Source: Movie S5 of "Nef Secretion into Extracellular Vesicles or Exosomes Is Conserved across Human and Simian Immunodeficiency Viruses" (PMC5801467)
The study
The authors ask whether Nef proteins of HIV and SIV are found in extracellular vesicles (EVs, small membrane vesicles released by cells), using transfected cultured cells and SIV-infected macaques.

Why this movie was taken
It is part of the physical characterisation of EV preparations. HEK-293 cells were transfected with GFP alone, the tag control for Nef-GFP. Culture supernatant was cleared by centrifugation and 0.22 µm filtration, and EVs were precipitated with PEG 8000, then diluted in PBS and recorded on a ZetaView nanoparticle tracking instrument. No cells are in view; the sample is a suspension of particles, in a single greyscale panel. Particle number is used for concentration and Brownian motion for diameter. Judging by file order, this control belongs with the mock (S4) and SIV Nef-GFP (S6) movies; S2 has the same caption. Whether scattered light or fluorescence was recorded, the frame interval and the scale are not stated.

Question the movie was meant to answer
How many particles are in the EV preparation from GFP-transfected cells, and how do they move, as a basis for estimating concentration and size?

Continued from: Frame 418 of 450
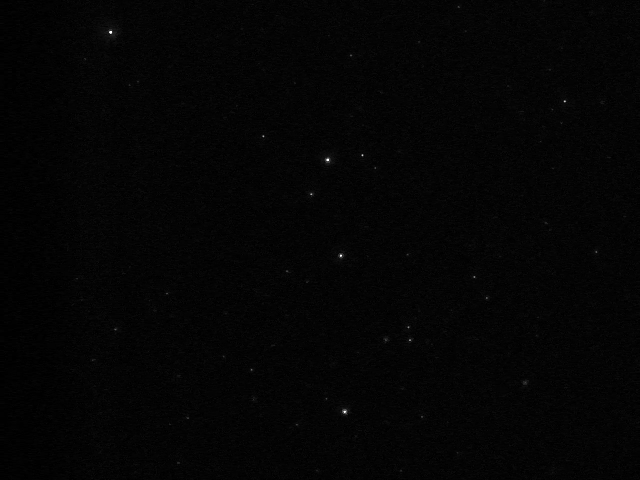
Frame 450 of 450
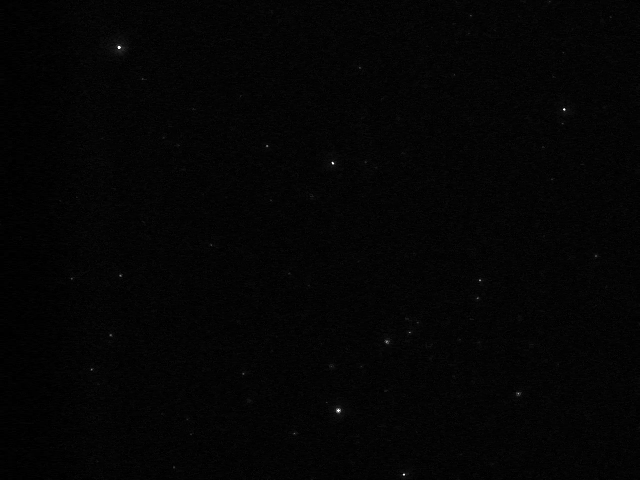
The suspension keeps drifting with weak shear and diffusion on top, and it ends sparse and mixed but thinner in detected particles than it began: about 30 points per frame against 44 at the start, with the bright ones down from about twelve to eight. The upper-left bright particle stays bright and no particle is seen to break up, so several bright ones leaving the detected depth is the likelier cause, not a real fall in concentration. The bright upper-left and upper-middle particles still move rightward as they sink, while the lowest large bright one and the right-hand one edge left. Two mid-right neighbours instead move sideways toward each other, as independent thermal steps or flow at different depths would allow.

The bright particle below the upper-middle one fades steadily until lost, two points appear at far left, and a faint one at the bottom edge becomes sharp. The right-hand particle nearly vanishes again, then returns more compact, so this fading was not loss. The central particle sharpens without splitting; its slow diffusion and unsteady outline throughout make a large clump likely.

No jump occurs, and 450 frames fit five 90-frame segments. Tracks within segments, corrected for local flow, could give diameters; concentration needs averaged counts plus the sampled volume and dilution. Neither would show vesicle identity or GFP content.

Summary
HEK-293 cells are known to release exosomes from multivesicular endosomes and microvesicles from the plasma membrane. Here, particles precipitated from the supernatant of GFP-expressing cells are suspended in PBS, where collisions with water move them and smaller ones diffuse faster. About 44 particles per frame are detected at first, roughly a dozen of them bright; the number holds until about frame 300, then falls to about 30, with eight bright. Throughout, Brownian steps ride on a slow, sheared drift: upper particles move sideways faster than lower ones in all five segments, and from the third segment the lower ones on average turn slightly the other way. Particles continually change brightness or disappear, probably by crossing the detection depth; the right-hand bright one vanishes and returns between frames 315 and 360. Abrupt jumps at frames 91, 181, 271 and 361 join five 90-frame segments across gaps worth roughly 20 to 30 frames of motion; the companion recordings jump at the same frames. The central particle stays whole while its outline flickers, and it diffuses about ten times more slowly than the typical particle, so it is probably a large clump.

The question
The movie answers partly. It clearly shows separate, mobile particles, several dozen per frame. Concentration cannot be calculated without the sampled volume and dilution, and the late fall in count, probably from particles leaving focus, shows why counts must be averaged. Diffusion can be measured throughout each segment once the sheared flow is removed; laser-driven convection is known to shift such size estimates downward (PMC8478152). The large clump sinks no faster than the others, so the descent is flow and not settling. Neither the steady sinking nor the strong shear recurs to this degree in the mock (S4), SIV Nef-GFP (S6) or other GFP (S2) recording, so both belong to this measurement. Diameter also requires the scale, frame interval, temperature and viscosity, and tracks should stop at each join. The movie alone identifies neither vesicles nor GFP content; in other work, free cytosolic GFP was detected in only a few per cent of vesicles from a related cell line (PMC8329990). Counts cannot be compared between samples without their dilutions.

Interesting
First, the central particle is the slowest diffuser in every segment, although others are as bright. By the Stokes-Einstein relation its hydrodynamic diameter is roughly ten times the typical one. If most particles are of ordinary EV size, it exceeds the 0.22 µm filter and probably formed afterwards, during PEG precipitation. I am fairly confident that it is large, less so of its origin; imaging before and after precipitation, or EVs isolated without PEG, would test this.

Second, that particle is more elongated and flickers more from frame to frame than the other bright ones, losing its orientation within a few frames. Tumbling of a nonspherical clump is the likeliest cause, with moderate confidence because interference could contribute. Cryo-electron microscopy and depolarised light scattering would help.

Third, brightness is a poor guide to size. Mobility differs between particles by more than sampling error appears to allow, so sizes are probably mixed, yet short-step diffusion shows no clear link to brightness; the wider wandering of some faint particles is a weak trend. Depth and composition, including possible lipoproteins or protein aggregates, probably blur the relation. Density gradients, detergent lysis, tetraspanin labelling and PEG-treated cell-free medium would separate these sources; fluorescence-mode tracking would test for GFP.

